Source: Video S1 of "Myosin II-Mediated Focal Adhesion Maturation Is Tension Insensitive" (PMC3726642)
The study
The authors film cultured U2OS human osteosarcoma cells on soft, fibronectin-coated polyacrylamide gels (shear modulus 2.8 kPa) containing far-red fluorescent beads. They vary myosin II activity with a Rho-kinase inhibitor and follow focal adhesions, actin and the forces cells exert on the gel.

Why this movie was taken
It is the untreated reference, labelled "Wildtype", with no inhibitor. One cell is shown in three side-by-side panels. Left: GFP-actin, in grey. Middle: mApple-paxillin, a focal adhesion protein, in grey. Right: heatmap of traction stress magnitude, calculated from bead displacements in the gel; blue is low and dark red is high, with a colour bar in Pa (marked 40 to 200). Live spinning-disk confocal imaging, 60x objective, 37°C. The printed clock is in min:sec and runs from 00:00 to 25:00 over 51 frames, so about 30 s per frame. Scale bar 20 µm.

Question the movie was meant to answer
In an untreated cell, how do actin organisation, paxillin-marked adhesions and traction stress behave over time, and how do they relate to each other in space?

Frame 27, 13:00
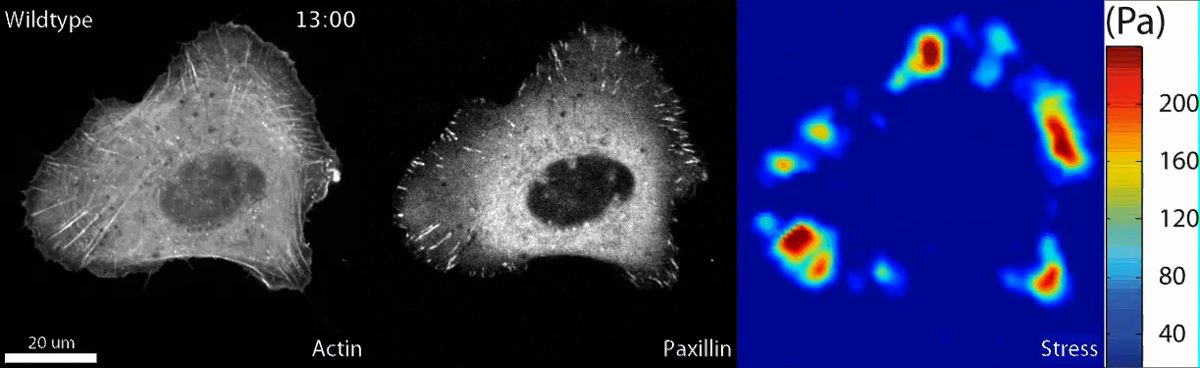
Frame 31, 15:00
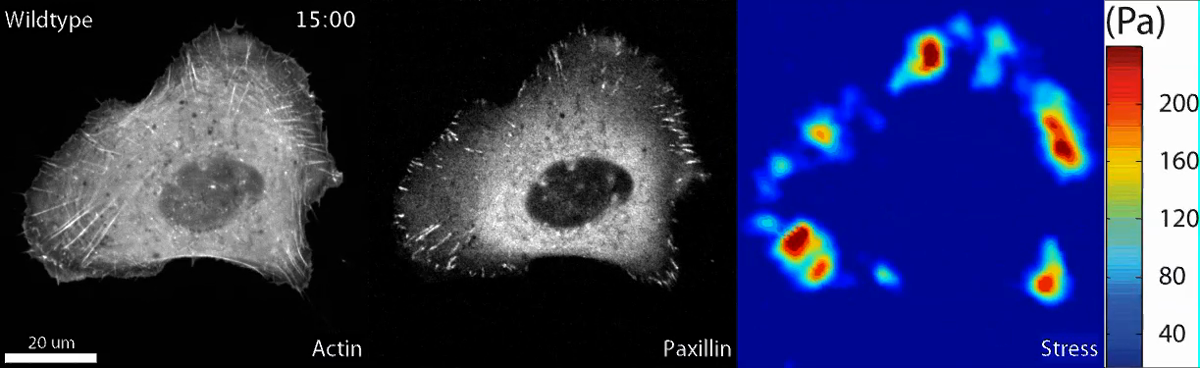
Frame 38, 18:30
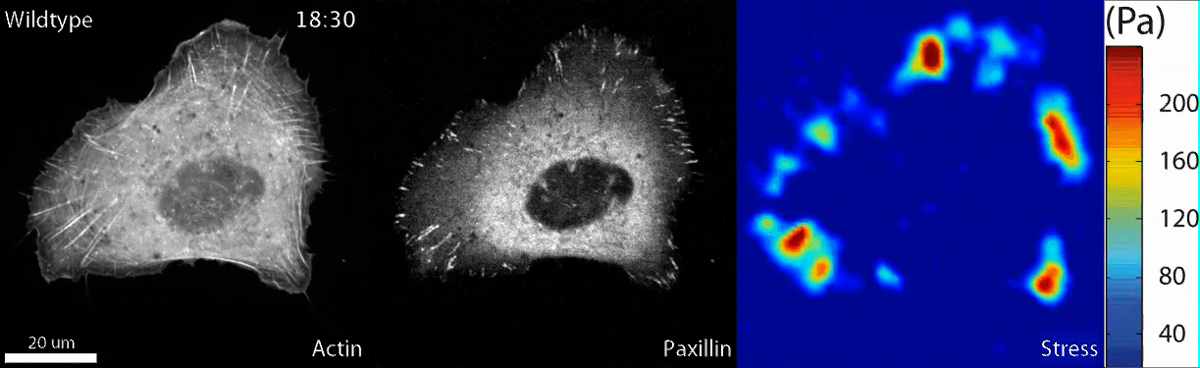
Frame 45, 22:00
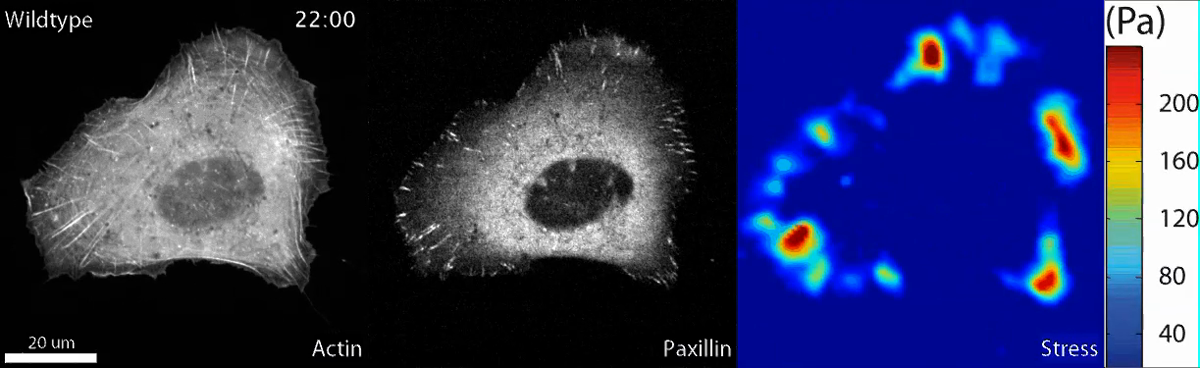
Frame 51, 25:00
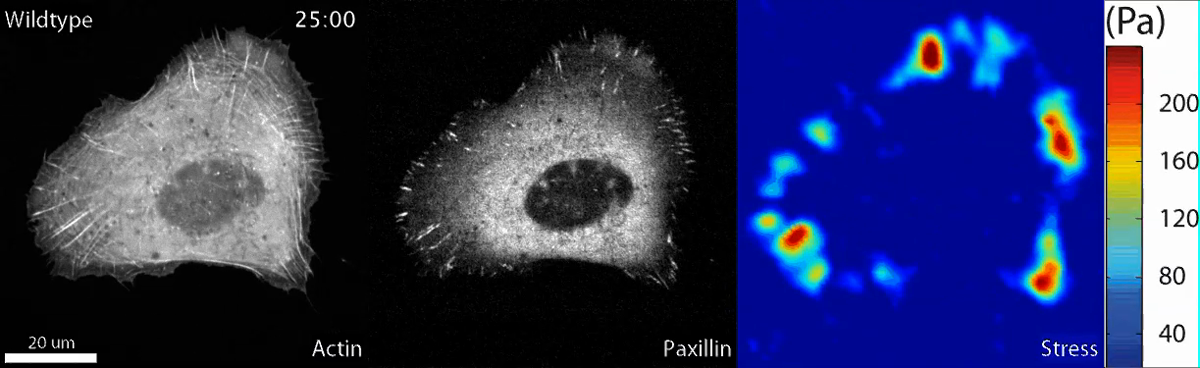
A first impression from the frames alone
One adhesion loses about half its load as its plaque shrinks in place, then regains some load without regaining paxillin. The inner stress peak falls from about 210 to about 110 Pa between 19:00 and 20:00 while its adhesion loses about a third of its paxillin without visibly sliding. Load then creeps back to about 150 Pa with the plaque still small. The same site lost and regained load at 15:30-18:30 with little paxillin change. Inference: the adhesion may have two ways of unloading, a reversible loss of tension or coupling, and a lasting loss of plaque. After the second it may carry more force per unit paxillin, which a single size-to-force rule would not predict.

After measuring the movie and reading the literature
Two neighbouring adhesions suddenly lose load and paxillin
In one event in one untreated cell, the pull at one attachment point dropped by about a third within one 30-second frame and stayed low for the rest of the film, while paxillin fell there and in a thin neighbouring adhesion; total pull did not recover, and force per paxillin did not rise above its earlier range.

This is one event in one cell. Which failed first, the motor, the actin link or the plaque, cannot be tested: frames are 30 s apart, myosin is not imaged, and I did not quantify the fibres. The first reader proposed two kinds of unloading, then more force on less paxillin. The load loss is real; the later claims are not supported.

Decoded from the heatmap, the inner stress peak fell from 211 to 134 Pa in one frame and to 111 Pa in the next. Local integrated stress fell 37%, while the rest of the map was unchanged in total. Small spots elsewhere moved within their own noise, one by -36%, briefly. It is the sharpest persistent drop by one detector, but by another an event at frame 30 in the same cell is as large.

The edge plaque beneath lost 17% of its paxillin, later 25%; one automatic window finds only 7% at the step. A thin second adhesion just inward, which the reader missed, lost about a third, having already faded 16%. The main anchor, cytoplasm and focus proxy were flat. The plaque's paxillin image shifted about 0.1-0.16 µm outward, but actin there did not, and the main anchor moved as well, so elastic recoil is not shown.

The recovery fails as a claim about load. The peak pixel climbs to about 150 Pa, but integrated stress is flat over the last eleven frames. Force per paxillin drops at the event and returns at most to its earlier range by peak, staying below it by integral. The earlier dip is about 15%; whether paxillin changed depends on the baseline chosen.

I infer partial release of a neighbouring pair with partial disassembly, at about 55%. Upstream tension loss, at about 30%, is the main rival: fibres remain visible and weaken later by eye. Other drops in this cell also accompany lower paxillin, but only frame 30 is usable and no quiet-site baseline was run. None of the five other movies shows a clear repeat; four have little stress to lose.

The source paper does not plot this event, but all its single-adhesion traces already show stress jumping at near-constant length, and it argues that size and force are not causally tied. Later work maps a context-dependent tension-area relation and traction oscillations. What remains is one example, useful as a pilot for faster imaging.

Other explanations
1. Upstream loss of tension (fibre or myosin slackens), paxillin following. For: fibres look weaker by f48 by eye (not measured). Against: no break seen. About 30%; not separable here.
2. Two distinct unloading modes (first reader). For: the f35-37 dip with B unchanged against f26-31. Against: B falls 12% against f32-33, other adhesions' paxillin dips too, one example of each, and the paper's own traces fluctuate this much at constant length. The higher force-per-paxillin part is not supported. About 8%.
3. Bead-tracking, regularisation or display artefact. For: 0.86 µm grid, colour decoding, main anchor's peak clipped at 240 Pa, one of the larger heatmap changes of the film. Against: persists 12 frames, map total unchanged. About 5%.
4. Focus or bleaching as the whole cause. Against: M, cytoplasm and focus proxy flat; it may explain about 5% of the paxillin loss. About 2%.

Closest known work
Nearest is PMC3726642 (source, opened): same cells and assay; single-adhesion force fluctuating at constant length and falling during disassembly. No abrupt step with paired paxillin loss is shown.
PMC4491829 (passages opened): vinculin tension and adhesion area have a plastic relation, with positive and negative correlation and either leading; large area changes mostly follow tension. It already rejects a single size-to-force rule. Differs: molecular tension sensor, not traction.
PMC12494029 (passages opened): traction at single adhesions oscillates with about 5 min period. Differs: micropillars, FAK sensor, growing adhesions.
Abstract only: PMC11217342 (optogenetic disassembly with inward sliding after a force rise); PMC3580286 (vinculin and force-dependent protein release).
'Tugging' force fluctuations (Plotnikov 2012) are recalled only; not returned by a check.
Left as new: one example of a fast partial load loss with paxillin loss in two adjacent plaques.

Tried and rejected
Whole-map bead or drift error: rest-of-map total unchanged at the step; individual spots within noise. Repeated frames: none. Stage drift: at most about 0.3 px at sampled frames, 0.5 px in the local window. Blur from the main peak: separate local maximum. Focus/bleaching: checks. Force-paxillin hysteresis: ratio never above its earlier range; Spearman peak-B 0.17 (f1-31, p 0.37), 0.44 (f26-39, p 0.12), -0.48 (f40-51, p 0.12), so the pooled r 0.86 for f26-51 is largely the step. The negative late value is in the direction the first reader proposed, but is not significant and comes from the peak, not integrated load. Recoil as independent proof: withdrawn, since actin did not share it and M also moved. A check returned nothing; rerun as checks. Not run: quiet-site paxillin baseline, fibre intensity over time.

